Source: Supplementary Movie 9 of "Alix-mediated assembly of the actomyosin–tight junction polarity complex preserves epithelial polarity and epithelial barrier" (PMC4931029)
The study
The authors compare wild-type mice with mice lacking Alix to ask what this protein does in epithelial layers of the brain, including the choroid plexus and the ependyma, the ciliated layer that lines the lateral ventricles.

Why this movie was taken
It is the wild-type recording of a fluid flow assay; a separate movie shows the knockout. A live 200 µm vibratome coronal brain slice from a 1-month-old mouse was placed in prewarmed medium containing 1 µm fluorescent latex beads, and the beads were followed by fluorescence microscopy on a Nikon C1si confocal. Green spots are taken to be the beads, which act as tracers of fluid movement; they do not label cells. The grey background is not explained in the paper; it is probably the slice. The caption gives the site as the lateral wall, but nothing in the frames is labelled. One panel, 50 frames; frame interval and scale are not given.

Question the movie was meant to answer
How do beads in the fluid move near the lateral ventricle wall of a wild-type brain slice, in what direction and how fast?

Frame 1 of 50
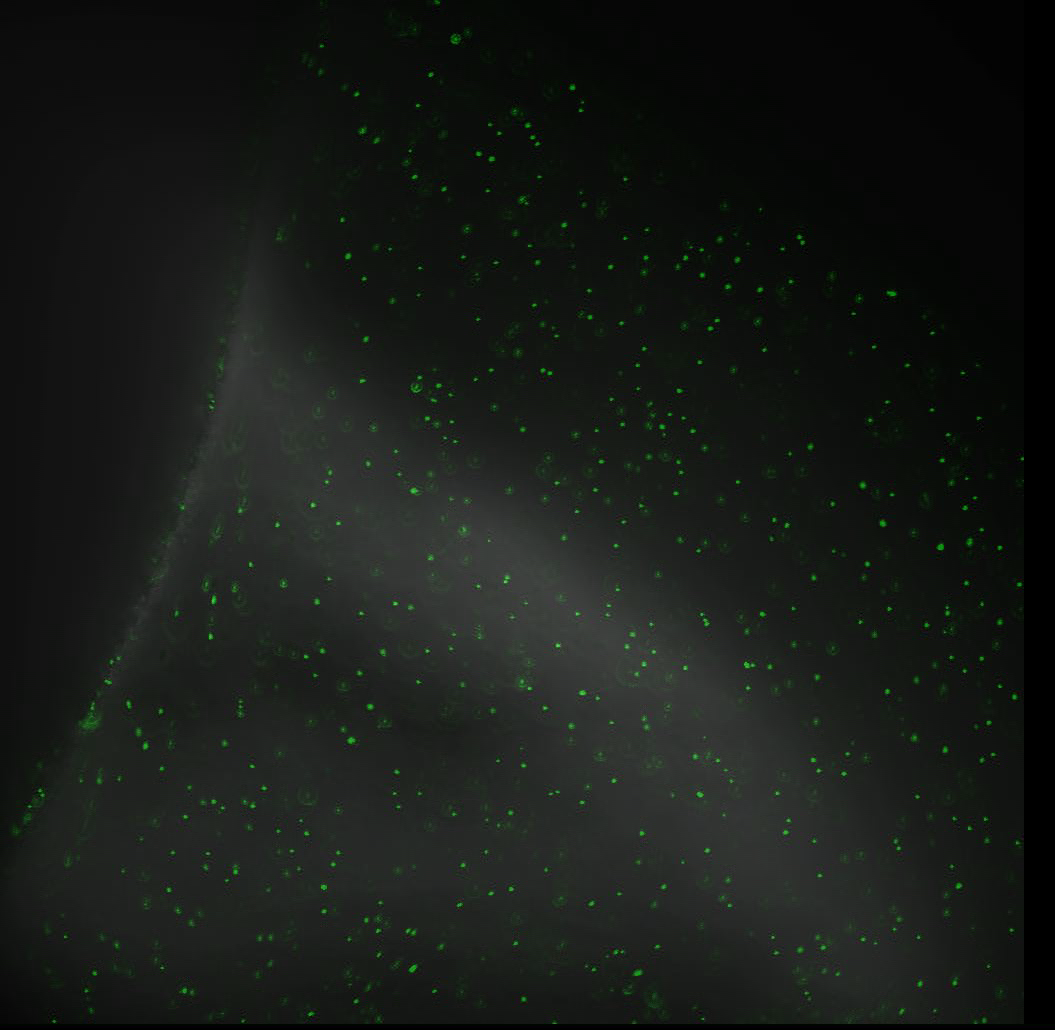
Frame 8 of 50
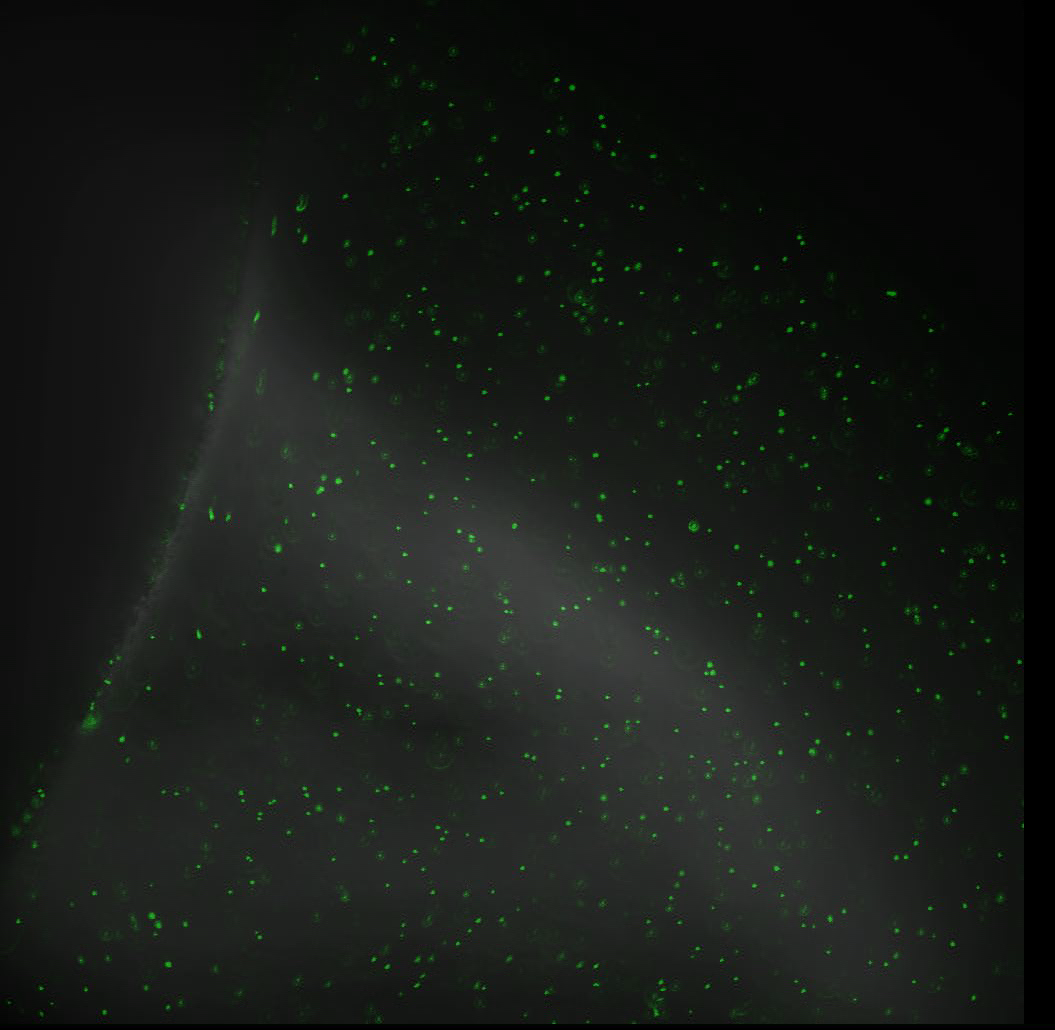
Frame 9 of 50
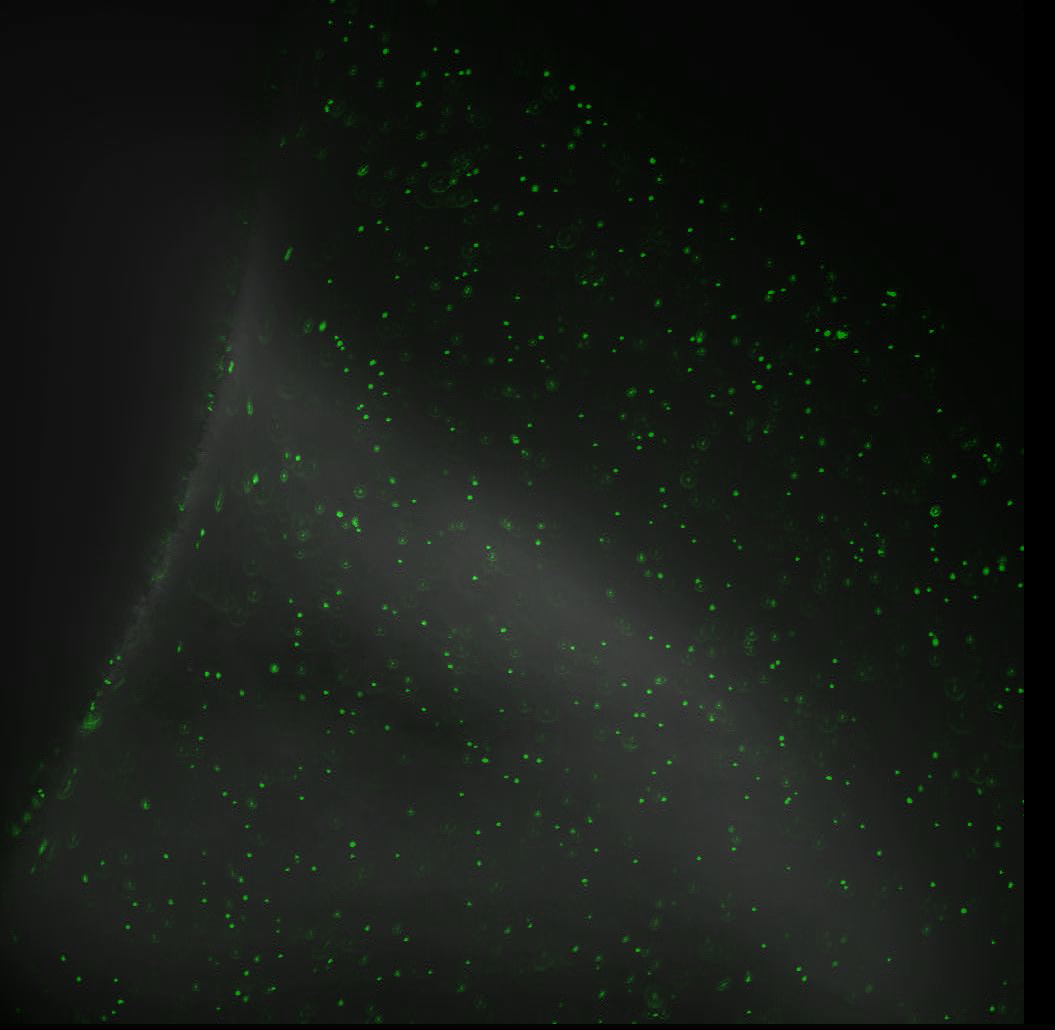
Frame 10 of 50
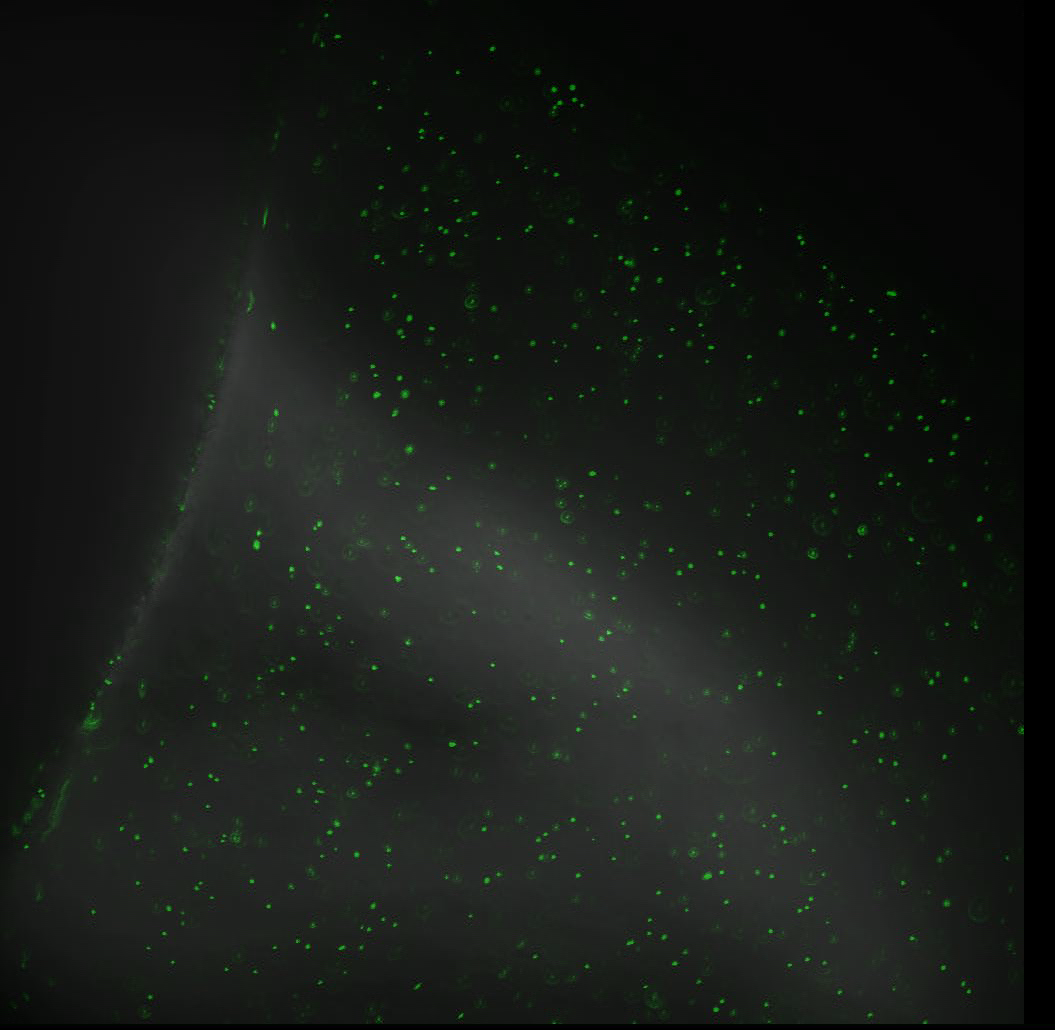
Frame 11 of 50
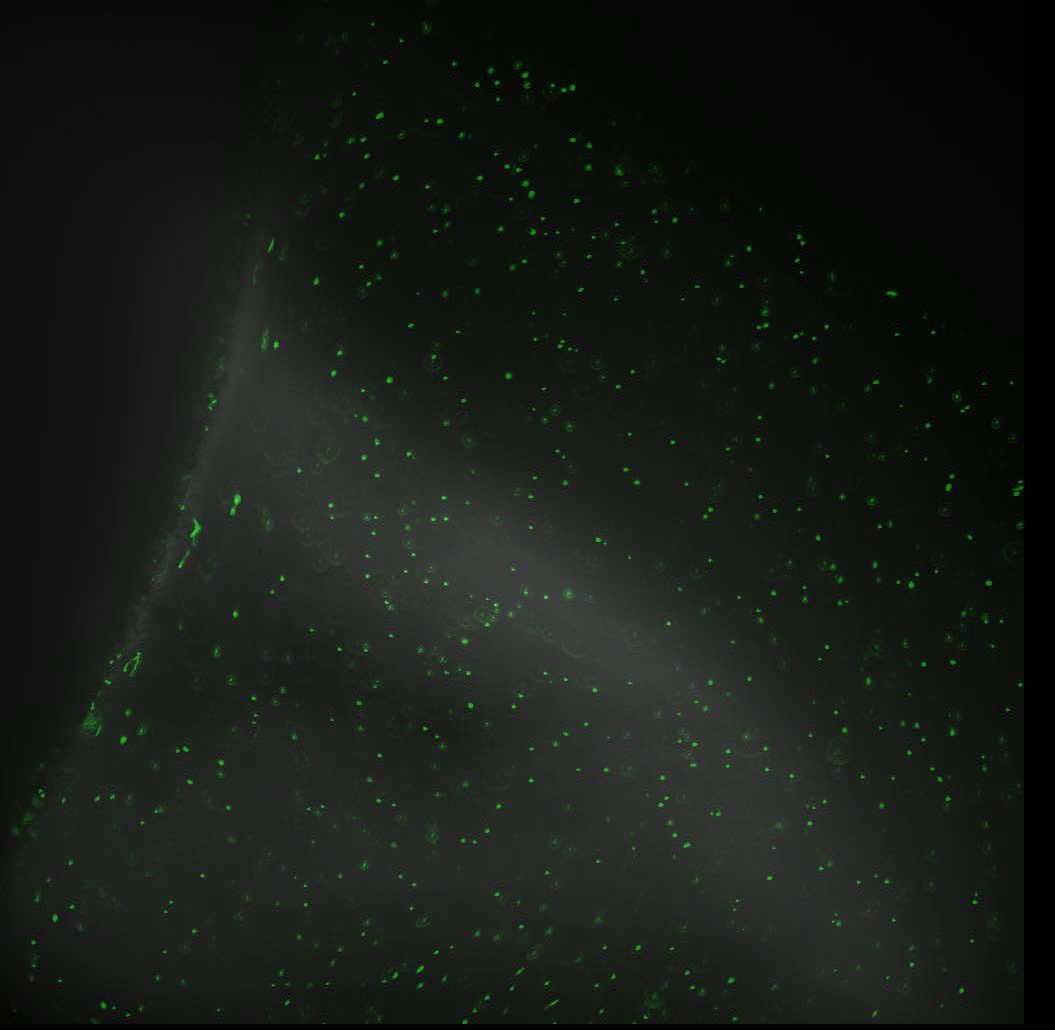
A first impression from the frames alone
Free beads beside the wall are consistently stretched along it and sparse, as expected of a fast one-directional surface stream. Seen: elongated beads hug the border and follow its local tilt, with length falling off into the fluid (clearest in frames 12, 21, 36, 38 and 48). The summary measured about 1.7-fold stretch and about half the open-fluid density. Established: a raster scan lengthens and thins out objects moving along with its slow axis, and shortens and crowds those moving against it. Inference: stretch and depletion are two independent signs of the same motion, with beads travelling with the scan at a substantial fraction of its speed. If the scan ran from the upper end downward, the stream runs toward the wall's lower end. The depletion could also be partly steric exclusion by cilia, and wall-guided dish flow is not excluded.

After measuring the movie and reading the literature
Scan-stretched beads reveal a fast wall-hugging stream
In one normal mouse brain slice, beads beside the ventricle wall look about twice as long as they should and are thinly spread, most likely because they move along the wall at about half the speed of the microscope's scan; the one mutant movie shows no such stretch.

The ependyma moves cerebrospinal fluid with beating cilia, and this movie is the wild-type bead assay of that flow. The first reader saw long, sparse beads by the wall and read them as beads moving with the microscope's scan.

What could not be done comes first. There is no reversed scan, arrested-cilia control, scale or line time, and frame-to-frame pairing did not establish the direction of near-wall beads. Direction, absolute speed and driver are therefore untested.

The observation holds in this one movie. Tall beads are 112 of 727 near the wall and 66 of 12,514 far away, in 42 of 50 frames. Stretch is 2.1-fold at 25-40 px and decays to 1.1 by 110-150 px, while density recovers over the same layers.

The scan reading passes its most direct test. A bead scanned while moving along should show more total light, in proportion to its stretch; a bead blurred by exposure should not. Light per bead rises to 2.2 times at 25-40 px with mean brightness kept, and the rise persists in unsaturated beads. Density times stretch removes most of the depletion, though not all (p 0.004 against constancy). The streaks have only 0.30 of the wall's slope, below both the scan (0.52) and blur (0.77) predictions but nearer to scan; flow not exactly parallel to the wall may explain the gap. So the streaks do not simply follow the wall.

Depletion is not a fully independent sign. The Alix-/- movie also has few beads right at its wall, without stretch, so exclusion or shading probably adds to it.

The image-vertical speed near the wall is inferred to be about half that of the slow scan. In the open fluid, two of 16 windows drift upward, each in 44 of 49 frame pairs. That would suit a downward surface stream with a return flow, but it is indirect. Cilia are the likely driver, since speed peaks at the wall and the one mutant movie shows windows moving at most 4 px per frame, with 2 tall beads of 302.

The paper reports vectorial flow and its loss in words. Figure 3, Supplementary Figure 4 and the supplementary legends contain no bead measurement. The equation is published for red blood cells (PMC6610068), and fast flow decaying away from ependymal cilia is published (PMC10442439). What is left is a practical reading of this movie: known optics reporting known biology, and a warning against taking bead size, density and streak angle at face value.

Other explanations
Motion blur during exposure (about 3%): predicts constant light per bead, dimming, and 0.77 of the wall's slope; all three fail.
Clumps, doublets or stuck beads (about 5% as main cause): some tall objects are touching pairs and would also carry more light; but they do not predict the thinning, the smooth decay over 150 px or stretched rings. A minor contribution is certain.
Steric exclusion or shading by cilia and tissue, as an added cause of depletion (about 60%): KO density is also low in its innermost layers (0.9-1.4 against about 3 per 10^4 px, at 20-50 px from a line drawn at the tissue edge) without stretch, and WT 15-25 px stays low after correction. It cannot make the stretch, nor easily the WT loss out to about 110 px.
Passive wall-guided dish flow or convection as driver (15-20%): not excluded, no arrested-cilia control. Against: speed is greatest at the wall, and KO fluid is nearly still in the one movie.
Local lens or focus distortion (about 2%): stuck beads on the same wall are mildly taller than wide (1.16) but 0 of 199 are tall.
Different acquisition settings in WT and KO (50 and 200 frames, intervals unknown): may exaggerate the genotype contrast; does not affect the within-movie evidence.

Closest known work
PMC6610068 (opened), the nearest: D_apparent = D_real x Vscan/(Vscan - V), longer when scanned along the flow and shorter against it, for red blood cells in line scans. Same physics. Differs: line scans, red cells; density as a second sign is not in the passages read.
PMC10442439 (opened): flow beside beating ependymal cilia of rat explants is fastest at the cilia (22 µm/s), greatly diminished at 300 µm, not detected on the non-ciliated side. Same biology by particle tracking.
PMC11870595 (opened at search terms only): bead flow on the lateral ventricular wall by fast camera.
PMC3839296 (opened): beads in the third ventricle by fibred confocal; no shape read-out in the passages seen.
PMC5510807 and PMC9022085: search listings only.
LEFT AS NEW: only the application, i.e. stretch, density and light per bead read together from an ependymal bead movie.

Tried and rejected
Cross-correlation within ±60 px: no usable WT bulk displacement in most windows (c about 0.02), while the same code finds KO peaks of about 0.7.
Bead pairing along the wall to prove direction: no peak beyond controls.
Third upward open-fluid window (500,720): withdrawn, positive in 29 of 49 pairs.
Streak wobble as a ciliary-beat signature: near-wall residual 0.33-0.41 px is no larger than 0.40-0.52 px far away; rejected.
Shortening of counter-flowing open-fluid beads: WT bulk ratio 0.877±0.005 against KO 0.915±0.008 is in the predicted sense, but beads matched to the upward displacement were not clearly shorter (0.897 vs 0.902; 0.886 vs 0.902; 0.923 vs 0.900). Many matches must be by chance (334 of 977, 377 of 971, 309 of 1,061 matched), so this test is weak; it gives no support.
Strict constancy of density x stretch: rejected (p 0.004).
Tilt equal to the scan prediction: not met overall (0.30 against 0.52).

